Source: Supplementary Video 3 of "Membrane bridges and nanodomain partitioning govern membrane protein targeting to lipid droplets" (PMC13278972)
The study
The authors track single molecules in living human SUM159 breast cancer cells to ask how membrane proteins move between the endoplasmic reticulum (ER) and lipid droplets. LiveDrop, the hydrophobic hairpin of the enzyme GPAT4, is their model cargo. SBP-LiveDrop carries a streptavidin-binding peptide, so an ER hook can hold it until biotin is added.

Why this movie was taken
To follow single cargo molecules together with an ER marker. Sparsely labelled SBP-LiveDrop (Halo tag dye) is magenta; the ER marker mEmerald-KDEL is green. Overlap looks white. It is one merged panel, imaged continuously with inclined (HILO) illumination at about 30 frames per second; the printed clock runs from 0 to 59.272 s. Scale bar 10 µm. Oleic acid treatment and time relative to biotin addition are not stated for this movie. The last frame shows much denser magenta/white signal than the first, possibly positions accumulated over time; the paper does not explain this display.

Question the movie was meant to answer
Where are individual SBP-LiveDrop molecules relative to the ER marker, and how do they move over time?

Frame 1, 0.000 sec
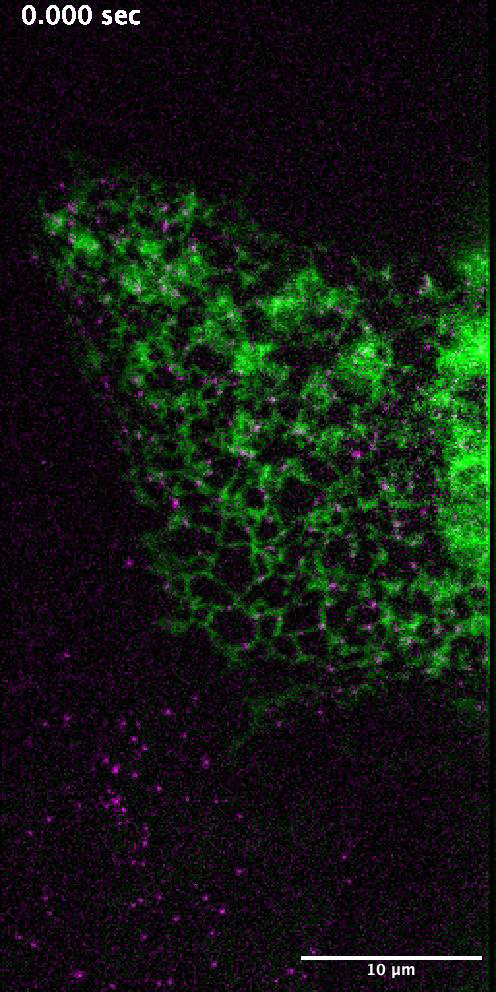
The ER of this SUM159 cell is a continuous membrane system, and the lumenal marker mEmerald-KDEL shows its layout: polygonal tubules joined at three-way junctions toward the lower, thin edge, and denser patches, probably sheets or tightly packed tubules, toward the interior and upper lobe. LiveDrop, the GPAT4 hairpin, dips into the cytosolic leaflet without crossing the bilayer, so it can live in the ER bilayer and also on the phospholipid monolayer of a lipid droplet. In earlier work it entered droplets as they formed in the ER, whereas full-length GPAT4 reached mature droplets later, through membrane bridges (PMC9481466). The experiment asks whether single molecules follow the ER as they diffuse, and whether any stop or leave it.

At this moment, sparse SBP-LiveDrop molecules are scattered across the cell, many overlapping tubules, junctions and dense patches, as expected for cargo in the ER membrane. A few lie beside the marker or in gaps; tubules thinner than the resolution, or out of focus, could explain that as well as droplets could. The gaps themselves cannot be called droplets, since none are labelled. Spots beyond the cell edge, where KDEL is absent, are probably dye stuck to the glass or molecules in an unmarked neighbour, so not every spot is ER cargo. One frame cannot show mobility or whether the hook still holds.

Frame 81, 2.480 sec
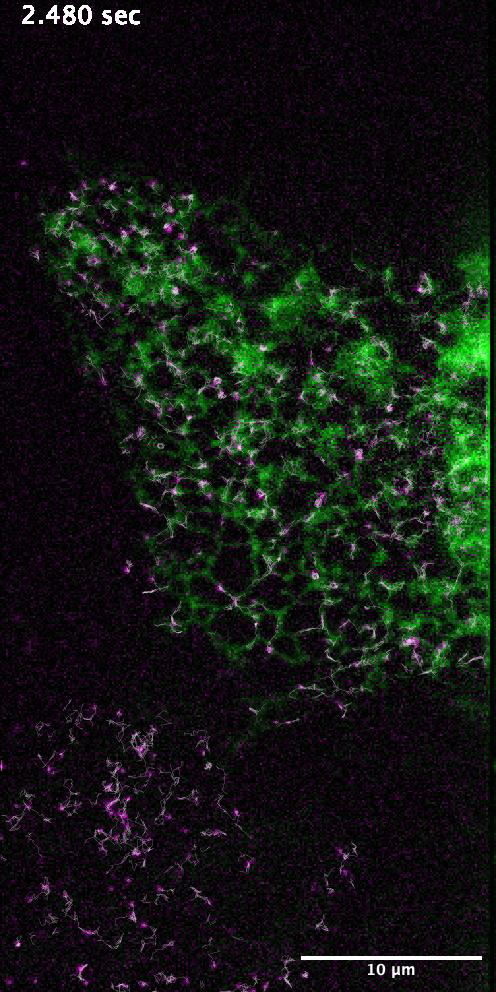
LiveDrop molecules are diffusing along the ER. Over these 2.5 s, fine trails build up behind the spots, apparently drawn tracks of past positions, so the denser signal does not mean more cargo has arrived. In the lower network, trails run along KDEL-marked tubules and bend or branch at junctions while the polygons barely rearrange, so it is mainly the cargo that moves, through a nearly fixed membrane. That fits a hairpin wandering randomly in a continuous bilayer; no common direction is apparent.

Other molecules stay local. One interior spot keeps nearly the same place throughout, and several trails form compact knots. Droplet binding, trapping in a small ER domain or sticking could each explain this, and no droplet marker separates them.

The spots beyond the marked ER also draw wandering, branched trails, so many are probably in a neighbouring cell lacking visible KDEL, which weakens my stuck-dye suggestion. Since those trails look whitish too, whiteness alone does not prove ER overlap.

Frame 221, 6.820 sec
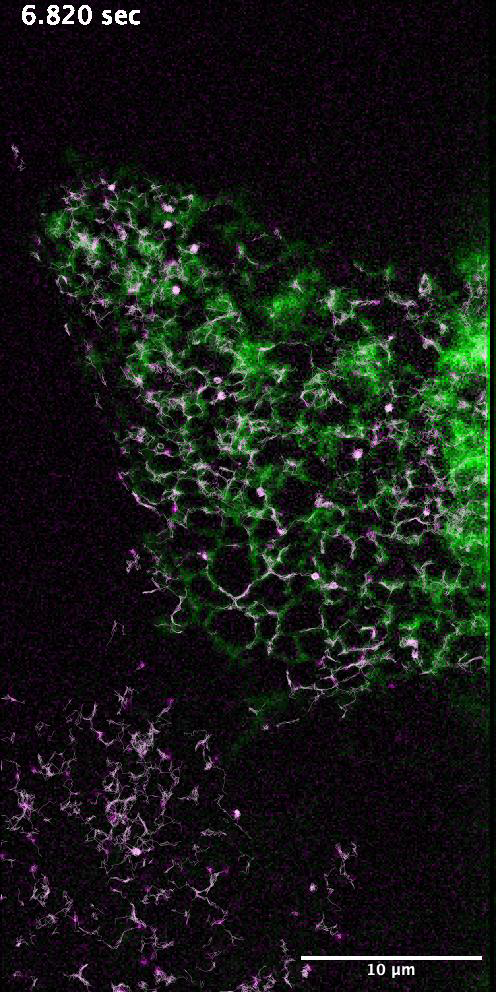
Free LiveDrop molecules keep exploring the ER, and over these 4.3 s their added paths begin to redraw the network itself. In the lower periphery, trails thicken along the same KDEL-marked tubules and meet at the same junctions, while the polygon interiors stay mostly empty. Repeated passes along one route suggest that the membrane confines the cargo; free cytosolic diffusion would fill those gaps. One new trail arcs across a weakly marked space in the interior, probably along a tubule too thin or dim to see.

A second, much less mobile population is now clearer. Several interior spots hold their positions throughout, filling in as compact patches roughly 0.5 µm wide, some beside dark gaps. Molecules restricted to small droplets would look like this, but so would a trapped ER pool or stuck dye, and blur adds to the apparent size.

The KDEL-negative neighbour builds a similar reticular pattern with a few fixed spots, supporting cargo in its own unmarked ER.

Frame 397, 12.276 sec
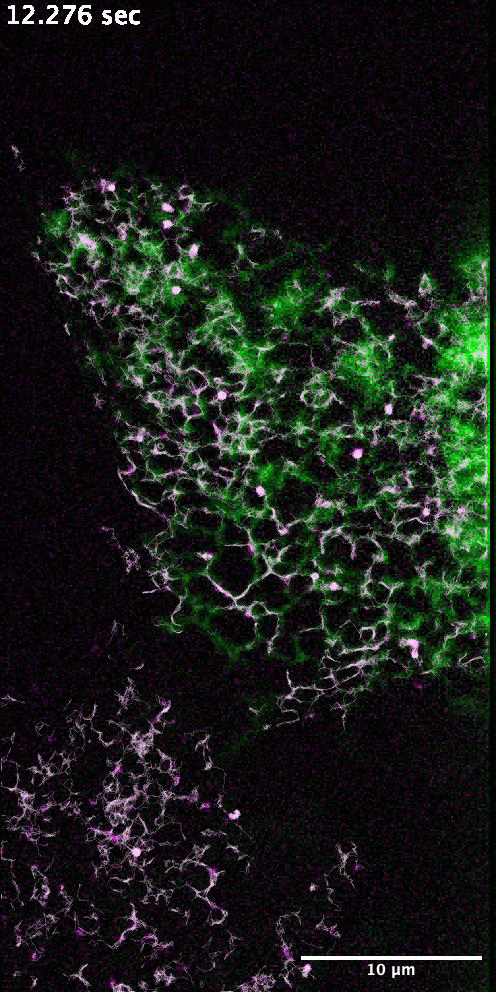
Mobile LiveDrop keeps sampling the same ER pathways. Over these 5.5 s, its trails thicken around the existing polygons and fill in more of the finer interior mesh, while most larger gaps stay empty. This strengthens the case for diffusion within a membrane. Near the brightest KDEL region, the trails interweave rather than follow single tubules, as expected for sheets or densely packed tubules, though projected depth would also mix paths.

The restricted population persists beside this traffic. Several interior patches fill to about 0.5 µm while surrounding trails lengthen, so cargo was still confined there during this interval, although the retained positions would hide a later departure. Near the lower edge, two neighbouring knots of trails fill into one bent patch more than 1 µm long. Its shape suggests an elongated ER domain, adjacent droplets or a host that shifted; a single spot of dye fixed to glass would stay round. In the neighbour, another patch extends slightly to one side, which slow movement of a droplet or ER domain could also do. No clear ER-to-droplet transfer is visible.

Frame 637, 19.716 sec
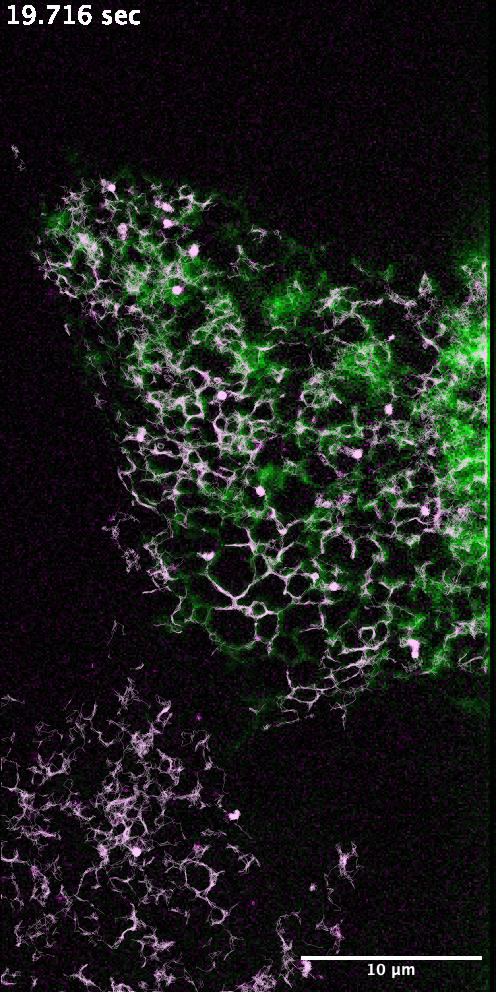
LiveDrop molecules are reaching more of an ER that was already there. In the lower network, their trails now line sides of polygons that KDEL had outlined earlier, and complete a small ring beside the large polygon, so these outlines reflect further sampling by diffusing cargo, not tubules growing or fusing. The neighbour's trails also close a ring, where no ER marker can tell sampling from a new tubule. Some KDEL-rich interior patches still have few trails; deeper, out-of-focus ER or chance undersampling could explain this as easily as true exclusion.

A compact patch builds up near the left edge, and another becomes clearer in the upper lobe. Because this signal is new, at least some cargo was confined during this interval, which the older retained patches alone could not show. Near the dense KDEL region, a trail thickens right beside a compact patch, so mobile and restricted cargo lie close together. That proximity could allow exchange, but no molecule can be followed clearly from ER to patch, and whether the patches are droplets remains open.

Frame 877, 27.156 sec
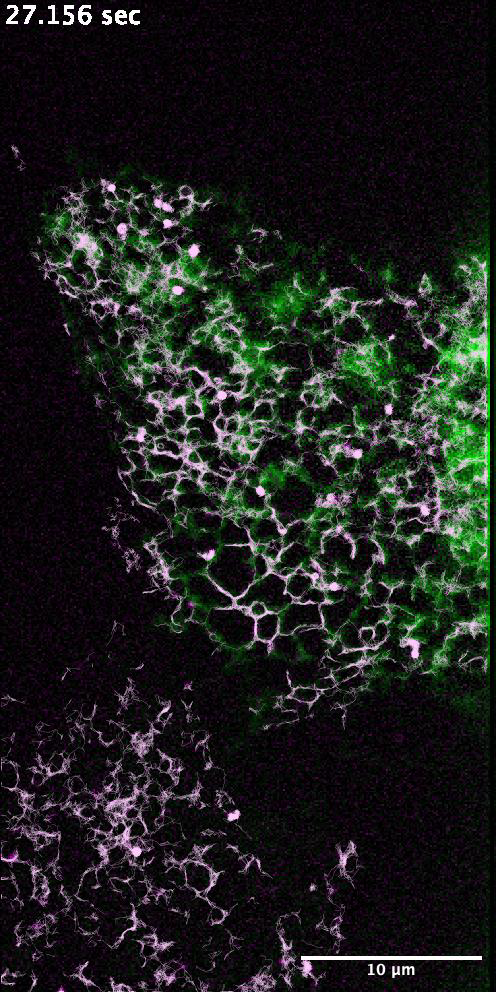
LiveDrop's map now grows more slowly, for two reasons. Mobile molecules often revisit ER paths already sampled, and fewer are still lit: the live spots in the marked cell are down to about a third of their number in the first seconds. Dye bleaching under continuous illumination is the likeliest cause, since the KDEL signal and lower ER layout stay steady, which argues against lost focus. The remaining cargo thickens trails around the lower polygons, beside the dense KDEL region and along an interior route toward the left edge, and traces a small ring more fully in the upper lobe. The large gaps stay largely empty, so the cargo still appears confined to membrane.

Beside a large interior gap, a loose cloud of trails in a KDEL-poor area gains a brighter, compact focus. At least one molecule probably lingered there, giving local confinement inside a region where cargo had already wandered. Capture by a droplet could do this, but so could a slow ER domain, a tubule end or repeated visits to a small moving structure; no clear path into the focus is visible.

Some older patches also change: in the upper lobe, one gains a second lobe and another fills in, so cargo was still being confined at these sites.

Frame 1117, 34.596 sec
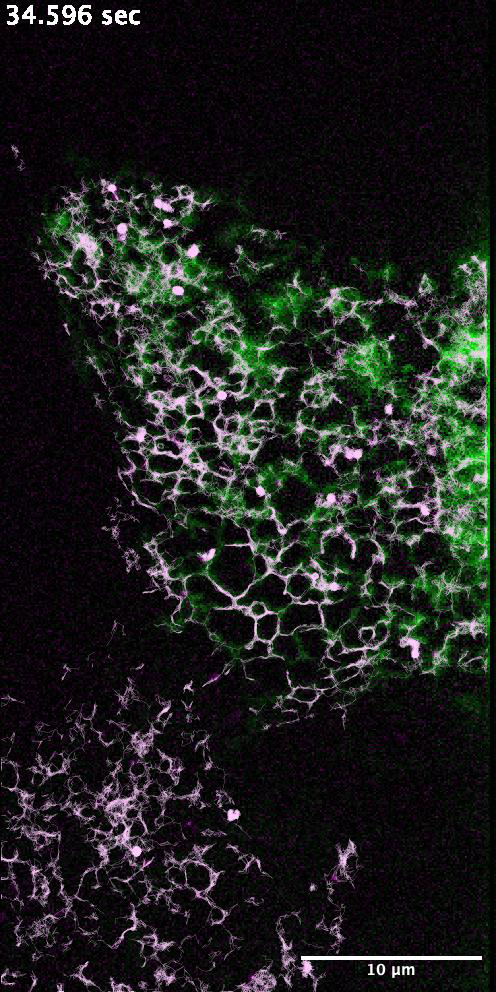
A single LiveDrop molecule now shows what the trails are made of. At the cell's lower edge it leaves the KDEL-marked network at about 32.4 s and runs some 2 µm outward along a nearly straight path with almost no KDEL signal, reaching the far end by 34 s. It then turns part-way back, drawing over its own trail. Two-way movement on one line fits diffusion along a thin ER tubule, too narrow or too poor in lumenal marker to see; a tubule growing outward could carry cargo one way but would not explain the return.

Elsewhere, coverage grows slowly, because only about a fifth of the early number of live spots remains. The dense KDEL region, already well covered, gains only a slightly fuller web.

The ER itself also shifts: beside the large interior gap, a compact KDEL-rich patch thins and spreads into a fainter arc over about 5 s. A small sheet or tubule cluster probably reorganised or moved out of focus, so old trails need not match present ER everywhere.

An interior compact patch gains a second lobe about half a micrometre away, growing from 0.5 to 1 µm long, and the neighbour's edge patch becomes two-lobed. Fresh confined signal arrived there, from a shifting droplet or ER domain, or from cargo held at an adjacent site; the accumulated display cannot separate these.

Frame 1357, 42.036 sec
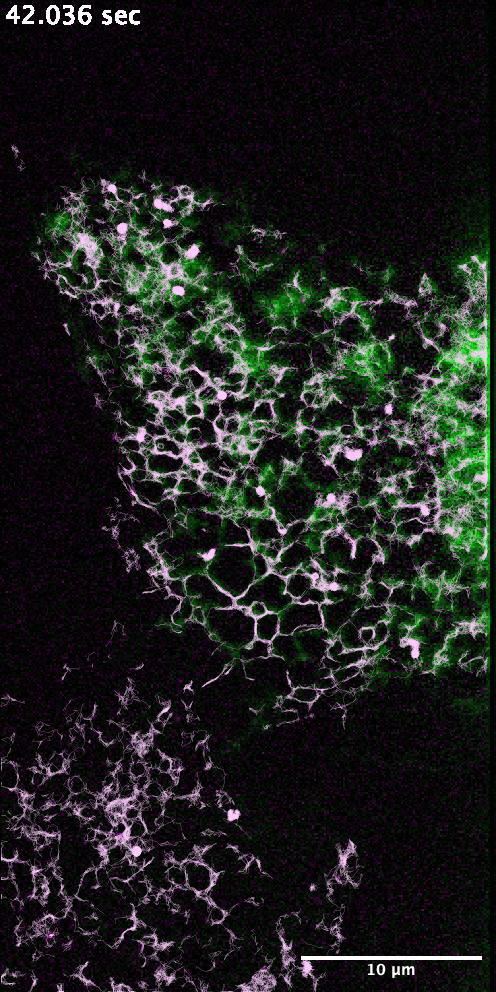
The LiveDrop molecule beyond the cell's lower edge keeps shuttling along its straight path: it reaches the far end again at about 34.8 s, turns, and is back beside the KDEL-marked margin by about 36 s, which thickens the trail. This repeated return favours a thin tubule joined to the network over one-way transport.

Other mobile molecules add little new path. Trails thicken around the lower polygons and the interior mesh, while the larger gaps remain largely empty. Retracing is part of the reason, but live spots have fallen below a fifth of their early number, and the neighbour now shows only about one at a time, so a slower map does not mean that the ER is fully explored.

Sampling remains uneven. A diffuse KDEL-rich patch near the upper edge gains almost no trail while nearby mesh still fills. ER lying partly out of focus is the likeliest reason, since blurred lumenal marker can still show where single molecules escape detection.

The two-lobed interior patch fills into one broader body about 1 µm long and 0.6 µm wide, and beside the large interior gap a second compact focus begins to form next to the one that appeared earlier. Cargo may be moving within one small structure, or the structure may be shifting. A droplet, cluster of droplets or small ER domain remains possible.

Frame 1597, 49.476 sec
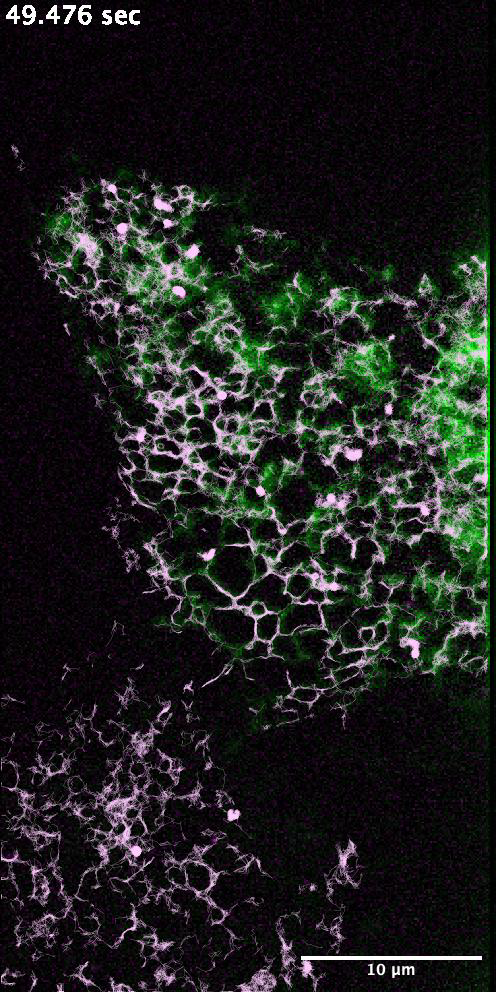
LiveDrop opens one new route while mostly staying on known ones. Near the lower right margin, a moving spot extends a trail from a mapped branch through an empty space, adding about 2 µm of winding path between roughly 45 and 47 s. Tubules that simply had not been visited still exist this late, so the map is incomplete. Elsewhere trails thicken only slightly, and the lower polygons keep their shape and empty interiors; only about 15% of the early number of live spots remains, so little change is expected.

The ER shows a clearer change beside the large interior gap. A KDEL-marked band that bordered the gap's upper side dims, splits into looser strands and has largely gone by 49.5 s, while KDEL across the rest of the cell holds steady. A tubule or narrow sheet edge probably retracted or moved out of focus there; the steady surroundings argue against a general focus shift.

The KDEL-rich patch near the upper edge gains at most a few fine strands, so it remains poorly sampled, but not closed to cargo. Most compact patches barely change, although the newer focus beside the gap becomes better defined. Stable outlines suggest that any cargo added there stayed confined, but cannot show exchange or how long a molecule remains.

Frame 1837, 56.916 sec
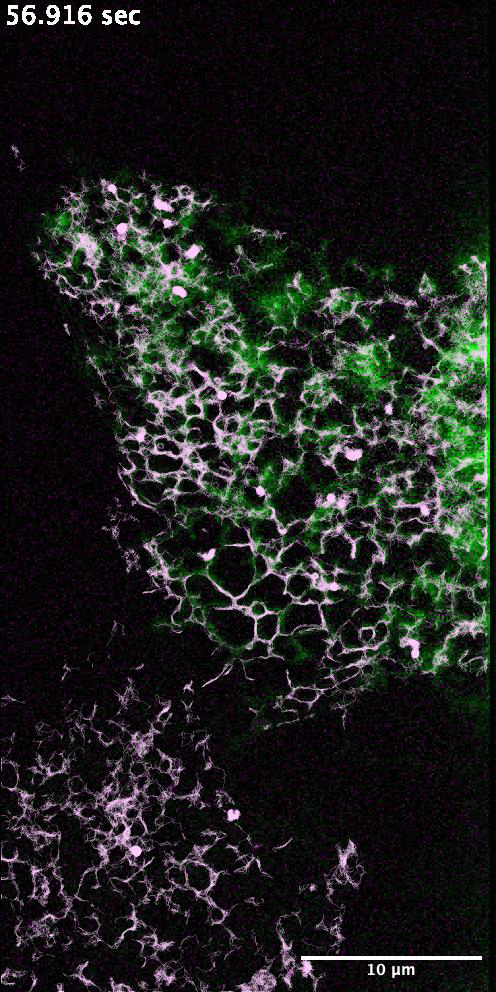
LiveDrop is still diffusing, but only about one in seven of the early spots is still lit in the marked cell, and the neighbour usually shows fewer than one at a time. The near-stop in map growth therefore says as much about the dye as about the ER. The lower polygons and their gaps hardly change. A few fine strands now cross a formerly empty space left of the KDEL-rich patch that borders the dense region, probably along a thin or newly positioned tubule, so empty gaps are not permanent barriers. Beside the KDEL-negative neighbour's network, one molecule draws a short new trail within about 2 s, showing that fresh movement continues there too.

That KDEL-rich patch keeps its shape, including a darker hole near one side. The ER beside the large interior gap is less steady: the KDEL band along the gap's upper side stays faint, and the small patch next to it brightens around 51 s and dims again by 55 s. Local membrane movement, or a slight change in its height, could do this.

The compact cargo patches keep their outlines. That fits confinement, but not droplet identity, and no entry into or exit from them can be followed.

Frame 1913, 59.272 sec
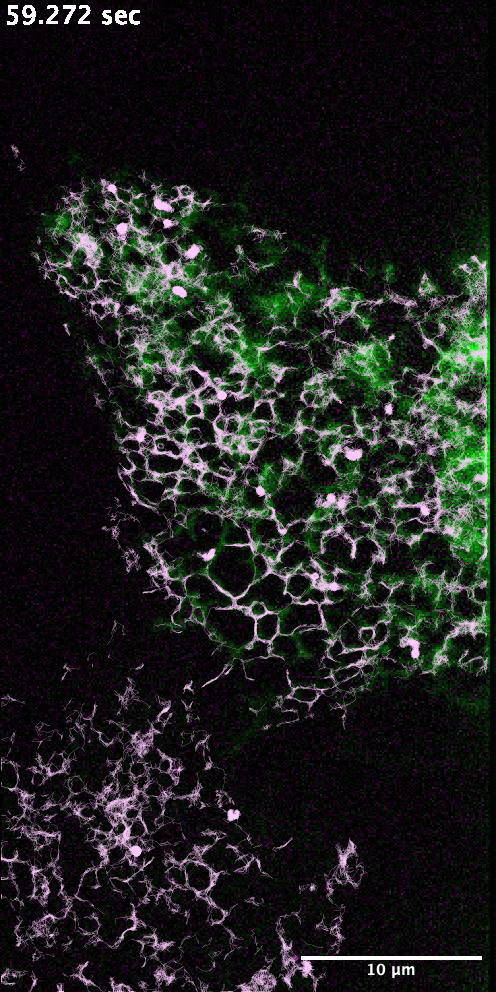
LiveDrop's remaining lit molecules add almost nothing to the outline over these last 2.4 s. Only about a tenth of the early number of live spots is left, so this pause mostly marks the end of the dye and does not show that cargo has stopped. The lower polygons, the dense KDEL region and the neighbour's network look essentially the same, and most large gaps remain empty. The compact cargo patches also keep their shapes, though retained positions would hide any molecule leaving. The KDEL-marked ER holds its layout too, with no lasting change.

Across the minute, the movie shows most cargo moving along ER-shaped paths while a smaller fraction is confined in patches, most of them about 0.5–1 µm across. Lipid droplets are plausible hosts for that fraction, but ER domains or stuck dye remain possible. Showing exchange would need a droplet marker and individual tracks that cross from ER to patch.

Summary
LiveDrop is a membrane hairpin that diffuses in the cytosolic leaflet of a continuous ER. Other work shows that it can also occupy a lipid droplet's monolayer. At 0 s, sparse molecules were scattered over a KDEL-marked network of tubules and denser patches. By 12 s, their accumulated trails had redrawn many polygon sides and junctions; by 27 s they closed several rings and had covered most of what they would cover in the dense ER. Most large gaps stayed empty, as expected for cargo confined to membrane. A smaller fraction built compact patches, most about 0.5–1 µm across; one interior patch grew a second lobe by 35 s and broadened by 42 s. The lower ER kept its layout while KDEL-marked ER beside one large interior gap shifted.

Map growth slowed throughout. Live spots fell by about nine-tenths in the marked cell and almost to zero in the neighbour, while KDEL stayed steady, so dye bleaching is the likeliest main cause. In the neighbour, new path per visible molecule stayed roughly constant; in the marked cell it also fell, so retracing of known routes contributed there.

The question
Partly answered. Most SBP-LiveDrop molecules in the marked cell move along ER-shaped paths, and a minority are locally confined. The 12.276 and 27.156 s frames show this best. In the lower network, about five-sixths of newly drawn path lay on the brighter half of the starting KDEL pattern, against half expected by chance. Some individual movement is visible: between 32 and 36 s one molecule ran about 2 µm out from the lower edge along a straight path and returned. In crowded ER, however, retained trails hide most directions, dwell times and departures, and their whitish look even in the KDEL-negative neighbour means that whiteness does not measure overlap. Droplets are plausible hosts for the confined cargo: in the companion movie with a droplet dye (Supplementary Video 2), 8 of 15 similar patches lay within 0.5 µm of a droplet seen at the start, against about 10% of trail positions. Here, without a droplet marker, ER domains and stuck dye remain possible. No ER-to-droplet transfer was seen.

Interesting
Some compact patches broaden or gain lobes, including one inside the marked cell (30–42 s), one in the upper lobe (20–27 s) and one at the neighbour's edge (by 35 s). Cargo may be exploring a small moving droplet, a droplet cluster or an ER domain. I am fairly sure of the shape change, unsure of its cause. A live droplet dye and time-stamped tracks would test it.

The KDEL-rich patch near the upper edge stays poorly sampled to 59 s. Out-of-focus ER is likeliest; true exclusion of the hairpin is possible but weakly supported. Volumetric imaging with an ER membrane marker, alongside a control membrane protein, would separate these.

Beside the large interior gap, a KDEL-marked band fades between about 41 and 50 s and does not recover, while the lower polygons and the cell's overall KDEL signal hold. A tubule or sheet edge probably retracted or tilted out of focus; I am confident of the fading, less so of the cause. Fast volumetric imaging with an ER membrane marker would tell.

